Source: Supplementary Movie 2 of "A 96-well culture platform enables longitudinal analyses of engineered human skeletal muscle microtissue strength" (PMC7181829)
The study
The authors grow primary human myogenic progenitors from patient back-muscle biopsies in a fibrin-based hydrogel, inside elliptical wells of a silicone (PDMS) 96-well plate. Each well has two vertical flexible micro-posts, one at either end, which anchor the tissue. They test whether function can be measured in the dish.

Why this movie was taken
It is part of the basic functional description of the tissues. A microtissue is filmed in bright field with an iPhone SE on a microscope, 4X objective. No fluorescent marker is described, so the red colour should not be read as a reporter. Needle electrodes behind the posts deliver square electrical pulses along the tissue; the opening title card gives 0.5 Hz (one pulse every 2 s). The supplement describes only 0.5 Hz; the main text also cites this movie for 20 Hz, so a second part is possible but unconfirmed. The text suggests about days 10 to 12 of differentiation. Playback speed and scale are not stated.

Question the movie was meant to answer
Does the tissue, or the posts holding it, respond to electrical pulses, and if so how and with what timing?

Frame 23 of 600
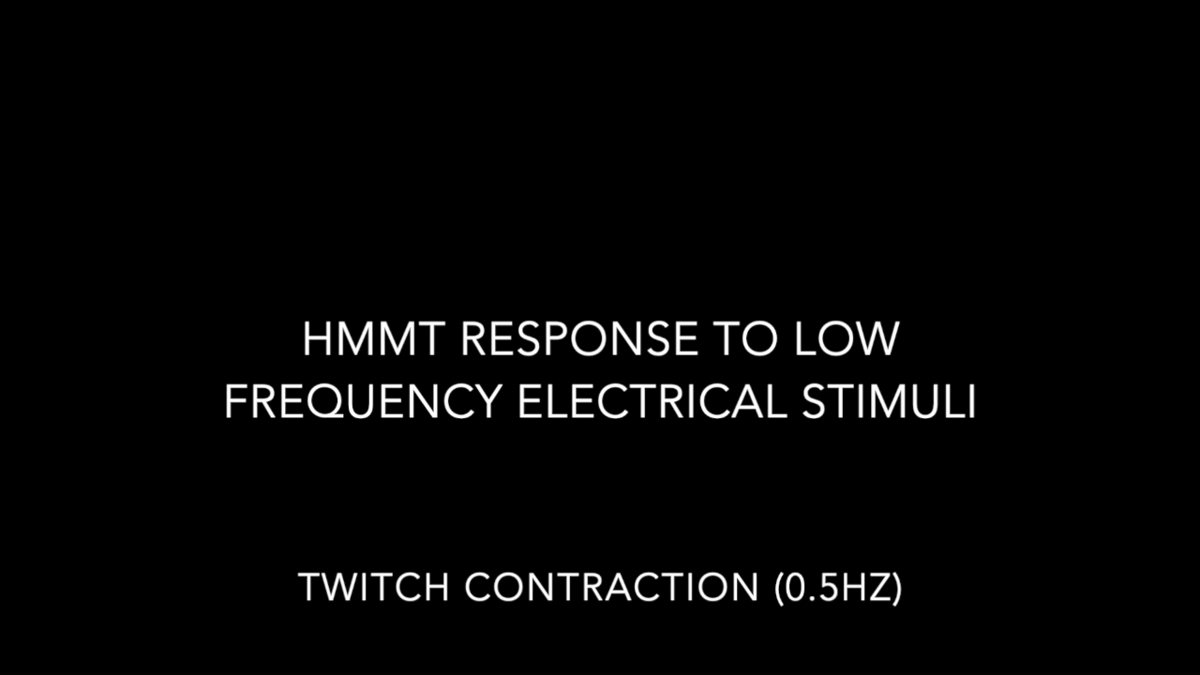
The system is a human skeletal muscle microtissue (hMMT): patient-derived myogenic progenitors that, in this kind of culture, fuse into multinucleated myotubes and align along the axis between two flexible silicone posts. The fibrin gel gives the cells a scaffold to remodel, and the posts act as artificial tendons, resisting the tissue's passive tension and bending when it generates active force.

In skeletal muscle generally, a field pulse depolarises the myotube membrane directly, with no nerve needed. Voltage sensors in the membrane then open ryanodine receptors, calcium leaves the sarcoplasmic reticulum, and myosin pulls on actin until SERCA pumps the calcium back. At 0.5 Hz, each pulse is followed by 2 s, which should be ample for calcium to clear, so a mature tissue would be expected to give separate twitches with full relaxation rather than a fused tetanus. The experiment therefore tests whether excitation, calcium release and sarcomeres are coupled well enough to shorten the tissue and draw the posts inward in step with the pulses.

The tissue's present state is unknown, because only the title card is showing. Its words "twitch contraction (0.5Hz)" give the authors' description of the response, but no tissue or post has yet been seen resting or moving.

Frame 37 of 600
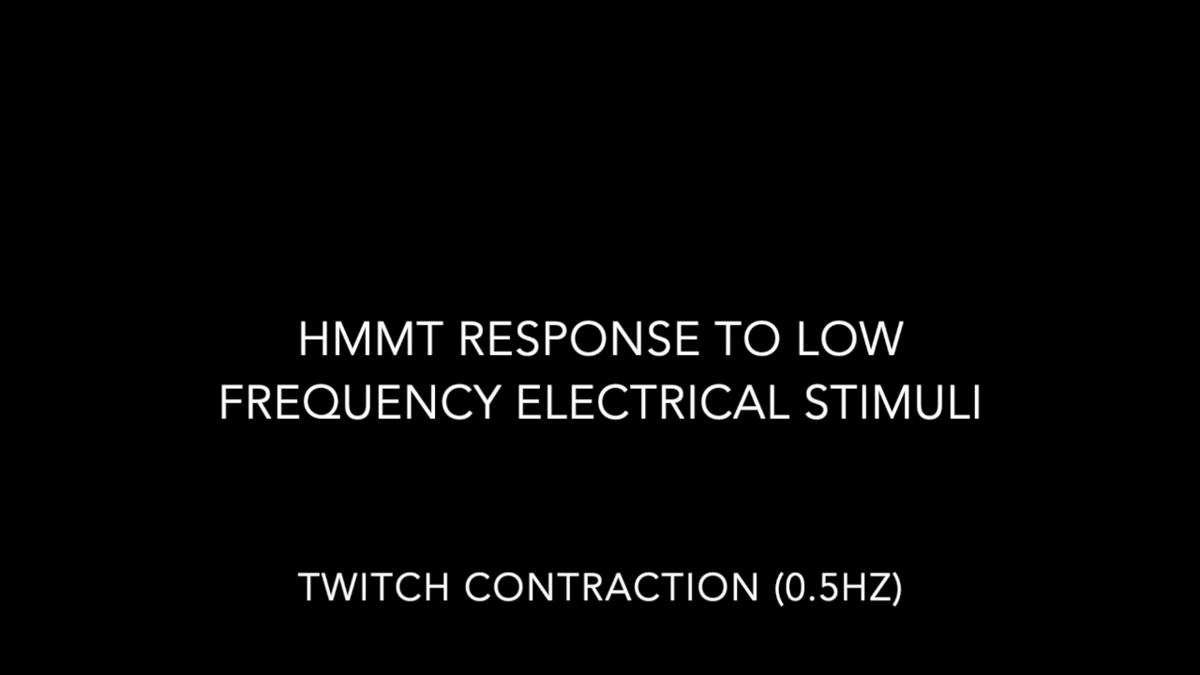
The microtissue is still out of view behind the title card, so this interval says nothing new about its biology: no myotube, post or pulse can be seen, and whether the tissue is resting or already being paced is unknown. The slow spreading of the lettering is a title animation and should not be read as the timing of any stimulus or contraction.

When the tissue appears, the first thing to establish is its resting state, meaning the post positions set by passive tension between pulses. Only against that baseline can an active twitch be recognised, as a brief inward pull on the posts followed by a return. Repetition of that pull at a steady interval would favour electrically driven contraction over spontaneous twitching, which cultured myotubes are known to show in other work.

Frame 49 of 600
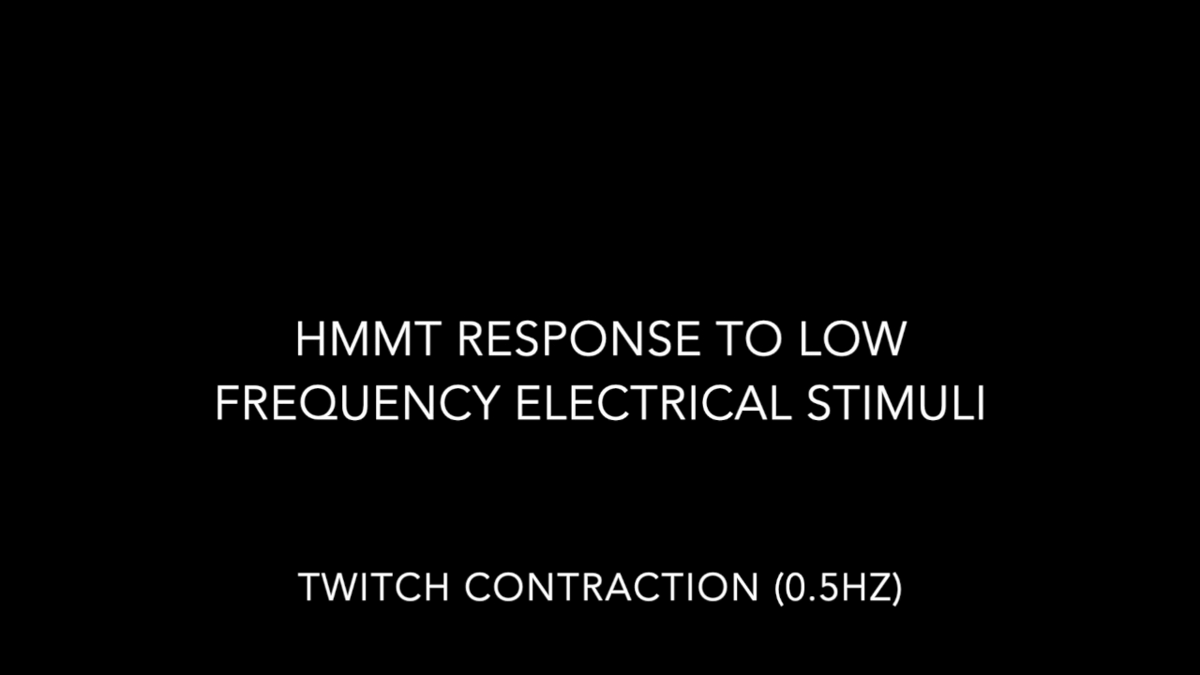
The microtissue has still not been shown: the title card fills this whole interval, so its resting tension, its posts and any response to a pulse remain unobserved. The absence of motion here is therefore not evidence of a quiescent muscle, and frames counted so far cannot be used to time the 2 s pulse interval.

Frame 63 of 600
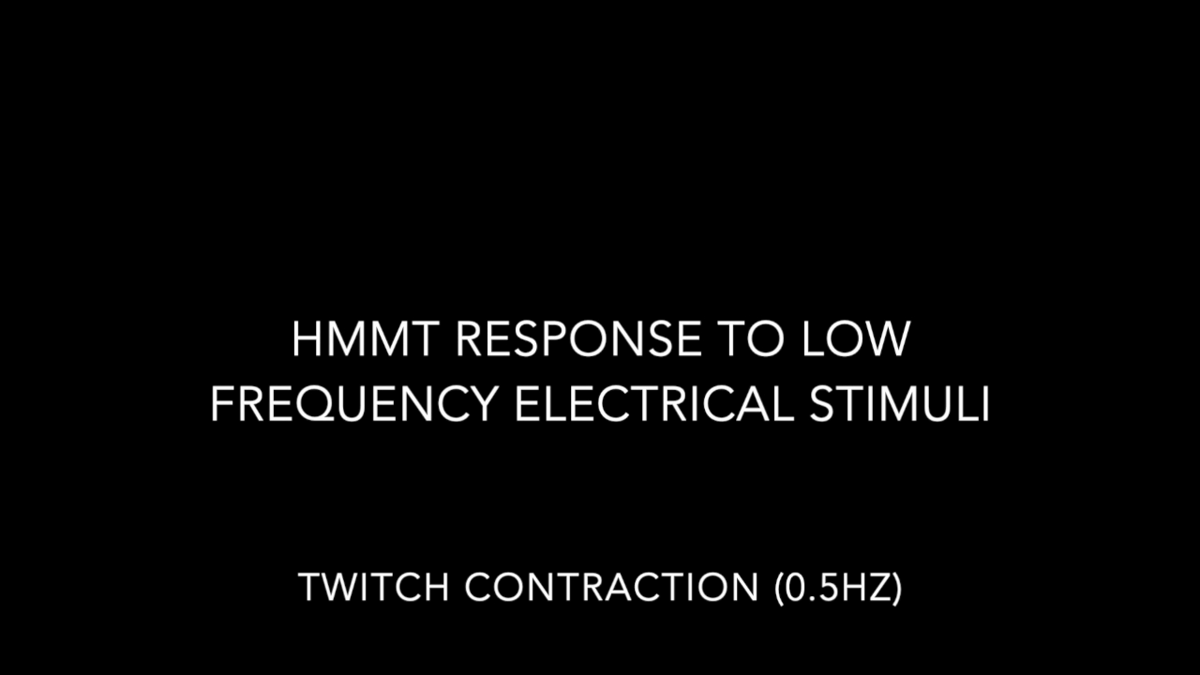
The microtissue remains unseen behind the title card, so this interval adds no evidence about its resting tension, its excitability or the timing of any contraction, and none of the earlier expectations is supported or weakened.

One point of physiology will matter once the tissue appears. The posts report only the net pull of all the myotubes along the tissue's long axis. In skeletal muscle generally, each fibre is electrically separate from its neighbours, unlike heart cells joined by gap junctions, so a single spontaneously active myotube would probably shift a small patch without moving a post much. A field pulse reaches many myotubes at once, so a driven twitch should shorten the whole tissue together and draw the posts inward. The spatial extent of the movement, as well as its rhythm, can therefore help separate paced from spontaneous contraction.

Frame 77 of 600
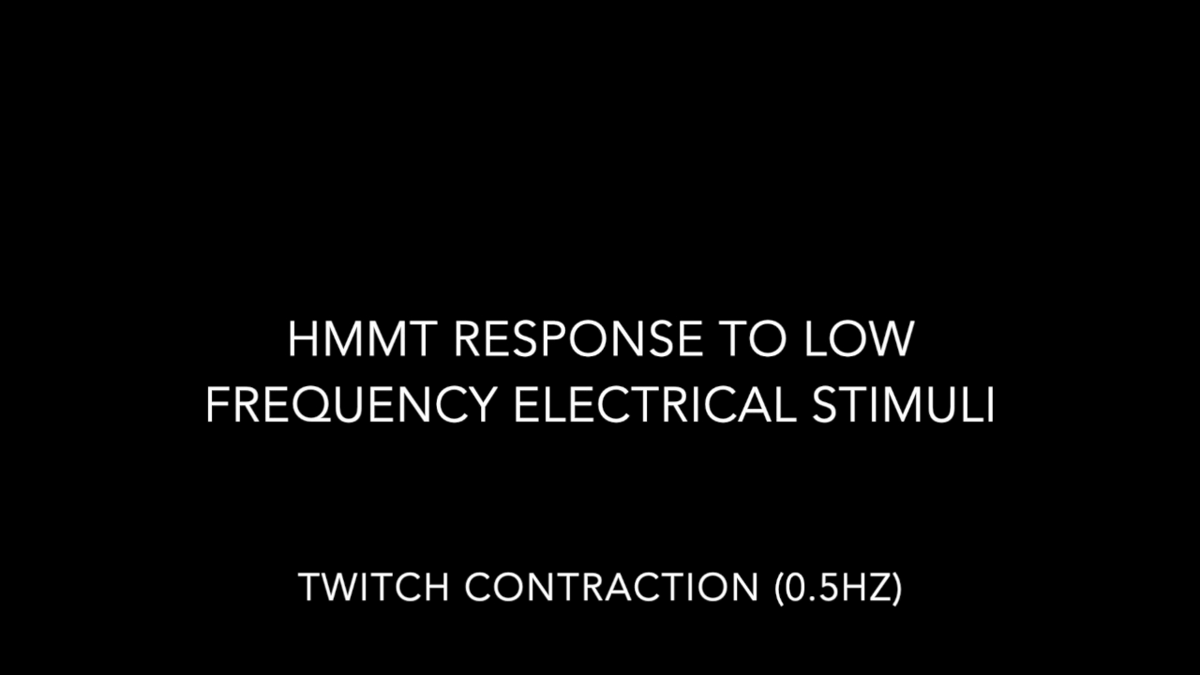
The microtissue is still hidden behind the title card throughout this interval, so its resting tension, its excitability and any response to a pulse remain unobserved, and no earlier expectation gains or loses support.

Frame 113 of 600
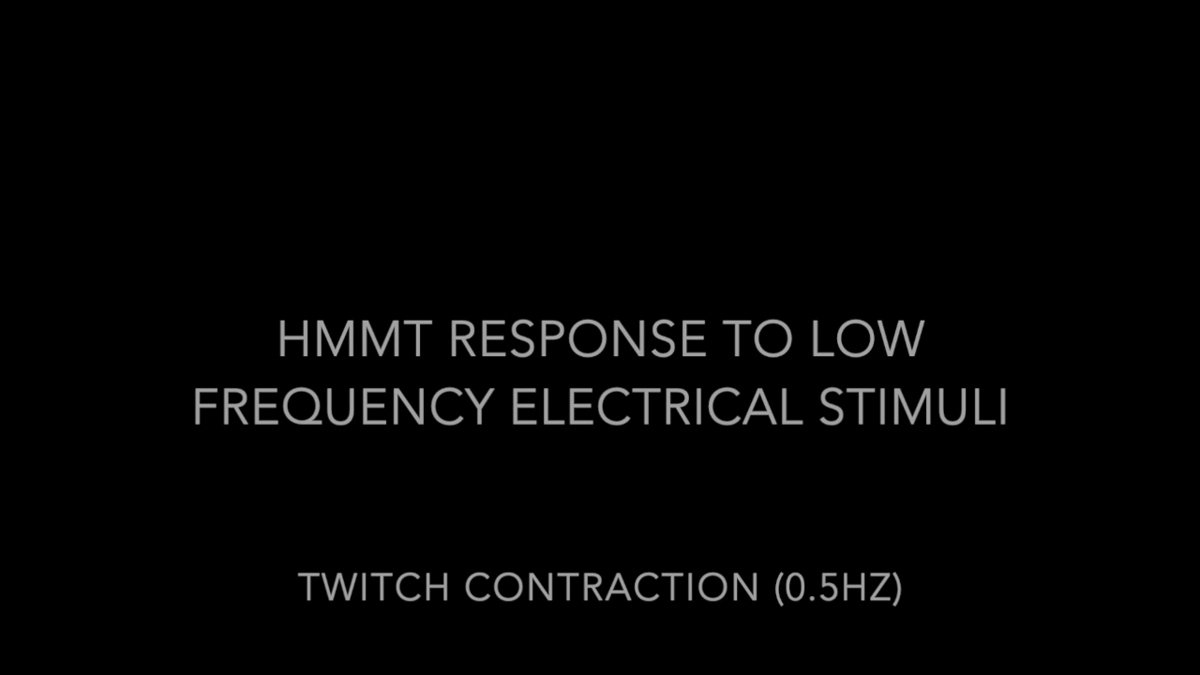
The microtissue has still not come into view, so its resting tension, its excitability and its response to a pulse all remain unobserved; the title card is only now fading, which is an edit and not a change in the tissue.

The fade does affect how the first tissue frames should be read. The clip may open at any point in the 2 s pulse cycle, so the first post position seen could belong to a resting, shortening or relaxing muscle. In skeletal muscle generally, a twitch rises faster than it decays, because calcium release and cross-bridge attachment outpace calcium reuptake by SERCA. A quick inward pull followed by a slower return would therefore fit an active twitch, whereas a dissolve from the title would brighten the whole scene without moving the posts. The resting baseline is best taken from the longest still stretch between movements.

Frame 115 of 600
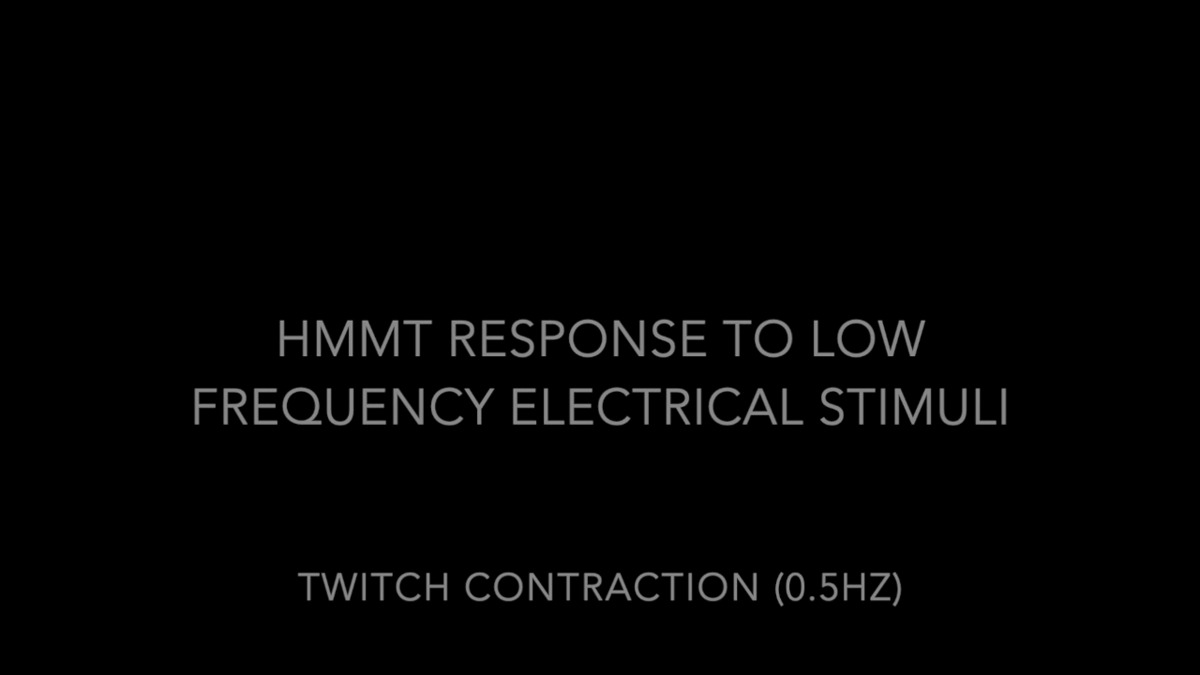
The microtissue is still out of view, so these two frames reveal nothing about its resting tension, its excitability or its response to a pulse. Only the title lettering dims further, which is an edit, and even with the frame brightened no post or tissue edge shows through the dark background. No twitch can therefore have been seen or missed here, and the muscle's baseline still has to be set from the first clear view of both posts.

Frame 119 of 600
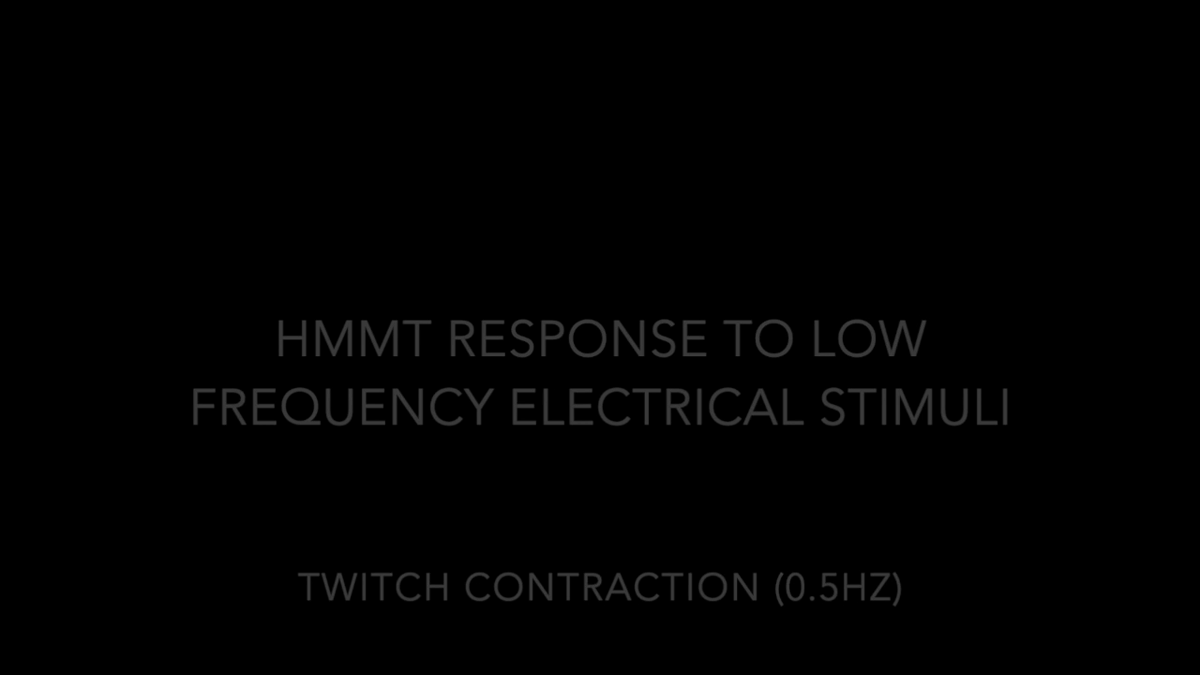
The microtissue has still not appeared, so its resting tension, its excitability and its response to a pulse remain unobserved, and no earlier expectation gains or loses support. The title is now almost faded out over a background that stays black even when strongly brightened, with no post, tissue edge or myotube showing through, so no contraction can have been seen or missed in this interval.

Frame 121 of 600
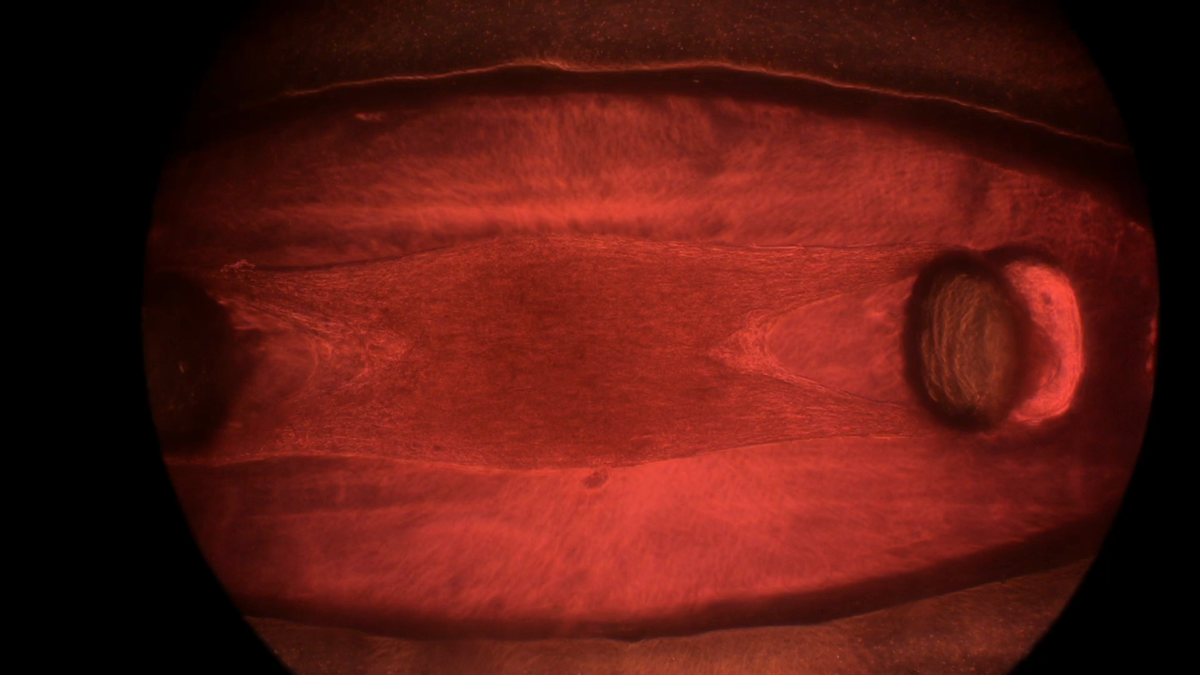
The microtissue is now in view as a compacted band of muscle slung between the two posts, which suggests its cells have already remodelled the fibrin and put it under passive tension. The band stands clear of both side walls of the well, and fine parallel striations run along its length, as expected of myotubes aligned by the tension between fixed anchors. Sarcomere banding cannot be resolved here. The middle is darkest, probably because cells and matrix are thickest there, and toward each post the band divides into two arms, so pull from the body should pass through the arms to the post.

A bright crescent lies on the outer side of the fully visible post. It could mean the post leans inward over its base, but post shape or oblique viewing could also produce it.

This single tissue frame cannot show whether the muscle is resting or twitching. The other post is partly cut off, so the fully visible post is a better baseline than the view of both I proposed earlier.

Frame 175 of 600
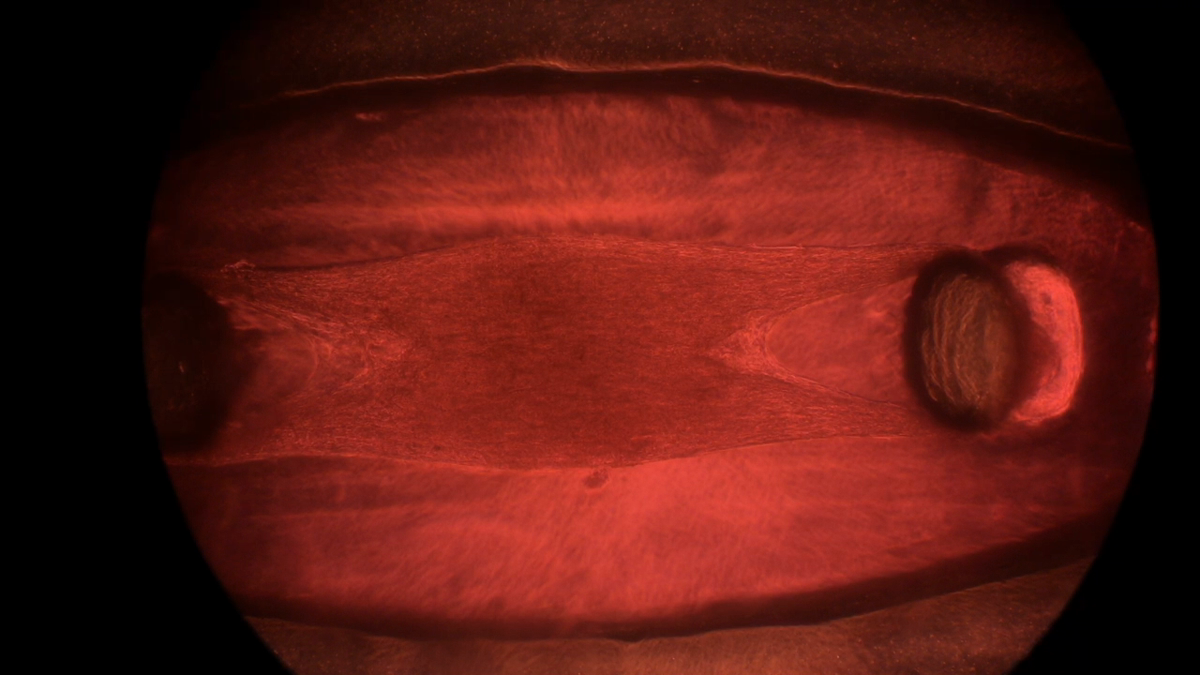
The muscle is at rest: its passive pull and the elastic resistance of the posts stay in balance, with no net shortening at any point in this interval. The fully visible post keeps its position and the width of the crescent behind it, while the fork where the muscle divides into two arms stays the same distance from the post. The striations in the body do not shift or bunch, so no local spontaneous twitching is evident either.

This stretch provides the working resting baseline I was waiting for. It may fall between pulses or before pacing starts, when myotube calcium would be low and few cross-bridges active, although calcium is not measured here. The post stays put throughout, so no brief twitch slipped by. The stillness does not show that the muscle is inexcitable, because no pulse marker is visible and playback speed is unknown.

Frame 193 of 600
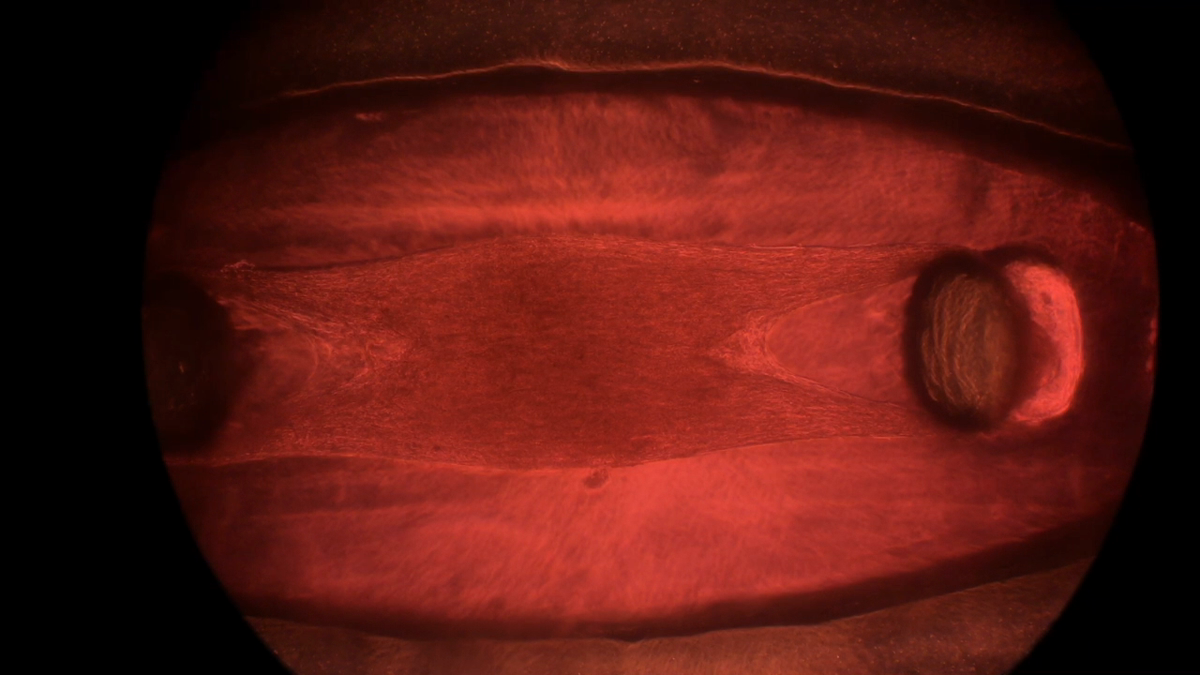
The muscle remains at rest, with its passive tension still balanced by the elastic resistance of the posts. The fully visible post, the crescent behind it, the fork between the two arms and the striations in the body all hold their places. No driven whole-tissue twitch or local spontaneous twitch occurs.

This strengthens the resting baseline. The steady post also argues against slow creep or a sustained contracture, either of which would keep drawing it inward or hold it away from its earlier position.

The muscle has now been still for more than 70 frames. If playback is real time at 30 frames per second, an assumption, that is longer than the 2 s between pulses at 0.5 Hz, so pacing has probably not begun. Without a pulse marker or known playback speed, the stillness still does not show whether any pulse was delivered and failed to excite the myotubes.

